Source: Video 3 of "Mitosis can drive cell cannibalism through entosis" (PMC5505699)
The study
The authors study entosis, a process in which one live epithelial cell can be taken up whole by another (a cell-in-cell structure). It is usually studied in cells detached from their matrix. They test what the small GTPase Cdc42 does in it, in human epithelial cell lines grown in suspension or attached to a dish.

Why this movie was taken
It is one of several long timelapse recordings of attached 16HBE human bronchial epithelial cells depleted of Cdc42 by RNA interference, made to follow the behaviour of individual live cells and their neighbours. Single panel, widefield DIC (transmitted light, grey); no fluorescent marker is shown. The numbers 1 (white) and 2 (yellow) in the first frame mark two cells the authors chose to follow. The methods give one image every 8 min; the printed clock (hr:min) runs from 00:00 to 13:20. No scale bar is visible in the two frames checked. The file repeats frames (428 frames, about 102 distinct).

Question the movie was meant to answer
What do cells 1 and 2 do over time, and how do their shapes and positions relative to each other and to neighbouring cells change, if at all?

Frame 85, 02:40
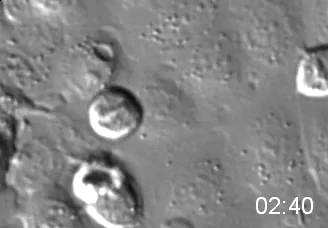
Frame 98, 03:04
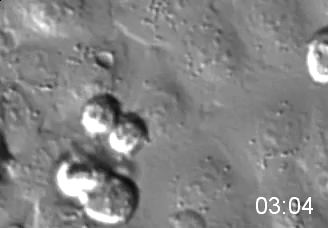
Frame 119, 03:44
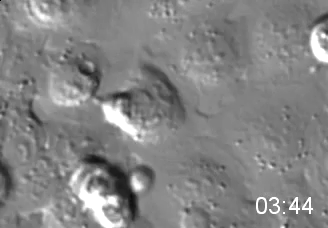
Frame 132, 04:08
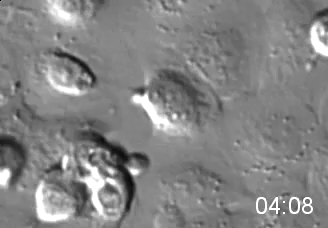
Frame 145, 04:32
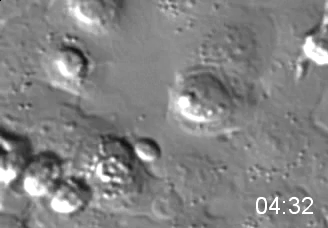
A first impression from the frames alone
Both daughters of an attached dividing cell disappear into a flat neighbour, still as a pair. Seen: cell 1 rounds, cleaves by 03:04, and its paired daughters press against cell 2 from 03:28. Their exposed relief is gone by about 04:24, and neither respreads in view. Known: entosis is usually studied after matrix detachment. Inference: mitotic rounding and slow reattachment may stand in for detachment, with the anchored neighbour as host. The uptake takes about an hour and starts about 20-30 min after cleavage, when other daughter pairs here are respreading. One event without a control cannot show that Cdc42 loss or mitosis caused it.

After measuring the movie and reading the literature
Dividing cell's daughters swallowed by attached neighbour
In one filmed event, a dish-attached cell rounds up, divides, and its newborn daughters appear to sink into a flat neighbouring cell; this is the event the authors filmed, outlined and described in their paper.

What cannot be shown comes first. This is one event in DIC, with no z, no DNA or membrane label and no control movie. It cannot prove enclosure, the number of inner cells, or that Cdc42 loss or mitosis caused it.

What is seen: an attached human bronchial cell (cell 1) lies flat at 00:00 beside flat cell 2, rounds by about 02:08-02:16 and cleaves at 03:04. At 03:12-03:20 its two round daughters touch cell 2. Their dark relief collapses from 822 px at 03:20 to 155 at 03:44 and 30 at 04:08, while an oval bulge with their material appears in cell 2. The file steps regularly, so no splice explains this. Two measurements do not help: the bright relief does not fall (529-883 px), and a pair that respreads loses its dark relief too (737 to 54 px). Uptake rests instead on a closed ring that stays in cell 2 for about 8 h.

Two details need correction. A bright tail stays exposed until about 05:04-05:12, so uptake takes about two hours from cleavage, not about one. And 'still as a pair' cannot be followed after 03:28: one round body sits in one ring until about 09:00, and two concentric rings are plain only from about 11:04-11:36. Side-by-side sisters look different in Video 2, where two lobes with two labelled nuclei share a vacuole.

In 4 of 4 other timelapses, all chosen by the authors, a dividing cell or its daughter ends inside a neighbour. Both daughters share one host in 1 of 4, and there the mother entered before dividing. A finished pair entering together is seen in 0 of 4. I therefore put both daughters in cell 2 at about 75%.

The finding is the paper's own. Its legend says cell 1's daughters engulf each other and are then engulfed by cell 2; Figure 2c outlines these frames; the text lists one or both daughters entering hosts. The cause is tested there: near-zero events in control sheets, a Cdk1 inhibitor that lowers attached events, alpha-catenin and ROCK dependence, mixed cultures, and electron-microscopy sections.

If the late rings are sisters, the movie shows clear nesting only hours after uptake, whereas the legend puts mutual engulfment first. Poor contrast or a shrunken inner cell explains this at least as well, so it is a weak lead (0.1).

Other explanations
A. Daughters merely lie above or below cell 2: against, a sharp closed ring moves with the host for about 8 h, and the paper sections comparable structures. DIC of this event has no z. About 4%.
B. Only one daughter enters; the other respreads unnoticed or dies: for, one round body is resolved at 05:28-09:00, the bright tail could be a second daughter or bridge remnant, relief loss also occurs on respreading, and single-daughter entry is described in 3 of 4 other timelapses. Against, the whole two-lobed relief moves into the host bulge, none is seen left outside, and late concentric rings fit two cells. About 20%.
C. The late inner ring is a shrunken inner cell or its nucleus in a swollen vacuole rather than a sister: not excluded without DNA label; overlaps B. About 25%.
D. Focus, splice or display artefact: against, neighbours look similarly focused and steps are regular. About 1%.

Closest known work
PMC5505699 (opened; the source): same cells, event and interpretation; adds that the sisters nest in each other. Nothing in the given finding is left as new. PMC9816111 (opened passages): entosis-like engulfment of daughter cells in Pals1-mutant mouse cortex, ROCK-dependent; different tissue and gene, inner cell described as held within the parent cell. PMC5624876 (opened passages): stages of entosis in attached A431 and MCF7 monolayers; no mitotic trigger in the passages read. PMC10907354 and PMC11059358: seen only as search results, reviews.

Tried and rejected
A box count of bright pixels around the daughters did not fall (639-839 px), nor did the bright connected component (529-883 px): both include host relief. The dark component falls, but falls in a respreading pair too, so it cannot by itself show uptake. By-eye sizes (mother about 55, daughters 36-38, inner body about 44-49 px) lean towards two daughters but depend on where the DIC edge is drawn and on swelling, so they do not settle the count. Searches for a paper on both sisters being internalised found nothing closer; a paper on entosis of aneuploid mitotic offspring is cited in PMC9816111 but was not retrieved.

